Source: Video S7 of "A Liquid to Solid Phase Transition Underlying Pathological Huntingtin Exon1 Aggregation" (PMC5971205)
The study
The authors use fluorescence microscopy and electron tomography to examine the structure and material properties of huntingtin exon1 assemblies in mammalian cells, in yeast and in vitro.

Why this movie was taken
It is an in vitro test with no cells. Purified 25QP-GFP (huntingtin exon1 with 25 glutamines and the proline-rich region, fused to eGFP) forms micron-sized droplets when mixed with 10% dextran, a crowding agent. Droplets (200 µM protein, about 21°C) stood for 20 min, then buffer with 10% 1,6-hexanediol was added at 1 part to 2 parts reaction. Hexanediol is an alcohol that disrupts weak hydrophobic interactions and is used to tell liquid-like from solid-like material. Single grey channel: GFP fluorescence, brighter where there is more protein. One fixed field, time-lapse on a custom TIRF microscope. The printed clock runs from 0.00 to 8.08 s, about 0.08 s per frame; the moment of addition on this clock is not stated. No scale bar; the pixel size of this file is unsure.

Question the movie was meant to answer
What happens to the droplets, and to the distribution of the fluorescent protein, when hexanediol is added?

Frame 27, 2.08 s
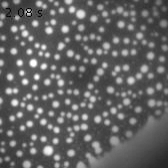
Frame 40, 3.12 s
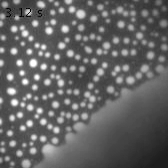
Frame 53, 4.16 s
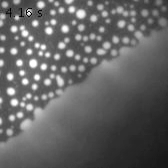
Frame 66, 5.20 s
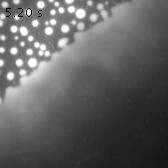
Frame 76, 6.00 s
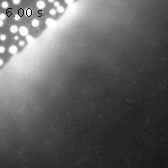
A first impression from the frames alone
The front behaves like a liquid interface, as if swollen dense phase becomes the continuous phase before it dissolves. Seen: the edge stays sharp from about 1.4 to 6.9 s. Droplets open into it through necks and bulges, and the bulges flatten within a few tenths of a second. Solution caught between merging droplets shows as dark notches (about 3.2 s), and the last untreated solution (6.6-6.9 s) is a dark pocket bounded by glow. Average brightness just behind the edge roughly matches the droplets plus solution it replaced (earlier notes). Established: a solute that simply dissolves droplets and spreads by diffusion should give droplets that shrink or fade into a blurred gradient; necking and flattening indicate interfacial tension. Inference: hexanediol buffer may first swell the protein-rich phase until neighbouring droplets join into one continuous layer (phase inversion), which then mixes with the buffer. The usual 'droplets dissolve' readout would miss this intermediate.

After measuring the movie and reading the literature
Droplets swell and meet a sharp-edged bright layer
In one movie, huntingtin droplets widened by about a tenth just before a sweeping hexanediol buffer reached them, then ran into a bright continuous layer whose edge was as sharp as a droplet's own; whether hexanediol or loss of the crowding agent did this is untested.

What cannot be decided comes first. This is one field of one movie, without depth, a dextran label or a buffer control. Cause and the identity of the bright layer are therefore untested.

What is seen is more particular than droplets fading. A boundary crosses the field at a near-steady 2.6 to 2.8 px per frame. In solution gaps its width (sigma 1.19 px, 810 fits) matches large droplets' edges (1.22 px) and does not grow over five seconds. Both values sit at the resolution limit. Gap brightness ahead of it barely changes, so protein is not visibly leaking forward as a gradient.

Droplets change before contact. All 43 that could be fitted were wider 4 to 8 frames before arrival than at their own baseline, 39 by more than 5%, with a median of +12%. Peak brightness held within 10% in 29 of 35. The control was not flat: 40 of 44 far droplets also widened, by a median 2.7%. The part tied to the front is therefore nearer 9%. Area counts agree, in three strips reached at different times.

At contact, droplets appear to open into the layer. The gap beyond the droplet lit early in 54 of 60 droplets, against about half of random positions. The droplet's own widened rim adds to this, so it supports joining without proving it. The droplet pattern then disappears, its contrast 3 to 4% within two frames, which argues strongly against a sheet sliding over intact droplets.

Two of the first reader's points fail. Flattening by tension cannot be separated from the boundary catching up. And the layer is about 22% brighter than what it replaced, rising later, so protein is carried along or seen through more depth. Frame brightness was also rescaled in the file. Fusions are quick even four seconds ahead of the boundary, so softening near it is not shown.

As to mechanism, the dissolution buffer contains hexanediol but no dextran, and dextran made the droplets form. Dextran loss might itself swell them. Figure 6E tested hexanediol with dextran kept at 10%. Dextran-free buffer without hexanediol, and hexanediol in 10% dextran, would decide.

The paper reports the moving front and dissolution; Figures 6, 7, S6 and S7 do not show the edge, widening or joining. Swelling before dissolution, and a dense phase taking over the volume, are known for salt-treated coacervates (PMC11733949). What remains new is watching a likely case at a moving front.

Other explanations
1. Protein-rich fluid sliding over intact droplets. Against: droplet contrast drops to 3-4% two frames after the edge and does not return; droplets change before contact. About 0.07.
2. Ordinary dissolution behind a flow-carried mixing front, the edge being only a flow boundary. For: steady speed, brightness piling up behind. Against: edge unblurred over 5 s, widening ahead, early far-side rims (54 of 60). About 0.25; it overlaps with the favoured reading because flow clearly carries the front.
3. Dextran removal rather than hexanediol. For: no dextran in the buffer; widening spans about 20 frames (54 px, about 5 µm if 0.1 µm/px), which with the front speed suggests a diffusivity of order 10 µm²/s, nearer a polymer than a small alcohol. Inference only: pixel size and near-glass flow unknown. About 0.5 as a main contributor.
4. Focus change or gain drift. For: gain drift is real and 40 of 44 far droplets also widened a little. Against: widening grows with nearness in bands reached at different times, and peak brightness holds. About 0.07 for the main effect.
5. Hexanediol softens droplets near the front. Fusions relax within about 1-2 s, but already at frame 2, 53 frames ahead, with no clear speed-up nearer. Figure 6B fusions take tens of seconds for larger droplets; unexplained. Not supported.

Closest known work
Nearest: PMC11733949 (opened at passages). Salt-weakened coacervates of long polymers first swell and then dissolve, and Flory-Huggins theory says the condensate phase can take over the whole volume near the critical point. Same: swelling before dissolution; dense phase becoming the whole. Left as new: seeing it droplet by droplet at a moving sharp front, in a protein-dextran system treated with hexanediol buffer.
PMC11082165 (opened at passages): a sharp pH front crosses BSA-PEG droplets, which swim toward it and dissolve. Same: imaged front. Differs: here fitted centres shift slightly away from the front, and droplets meet a continuous layer.
PMC12084347 (opened at passages): how hexanediol suppresses FUS phase separation; passages found describe no swelling or front.
PMC7948595 and PMC6406554: not opened, search results only.
PMC5971205 (source, opened): dissolution only.

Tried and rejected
A contour comparison with passive engulfment failed technically and is not used. An automatic fusion count found 4 events and missed visible ones, so no fusion rate with distance is claimed. Fitted local background fell 5% ahead of the front, but direct gap pixels did not fall: treated as a fit effect, and the 15-20% rise in fitted total signal is not relied on. Softening near the front was not supported. The far-field sham was not flat (40 of 44 wider, median 2.7%), which lowers the effect tied to the front. My first draft gave 82 droplets for the arrival map; 82 were detected, 66 lay inside the margin and 60 could be tested. Absolute brightness after frame 60 is not used.

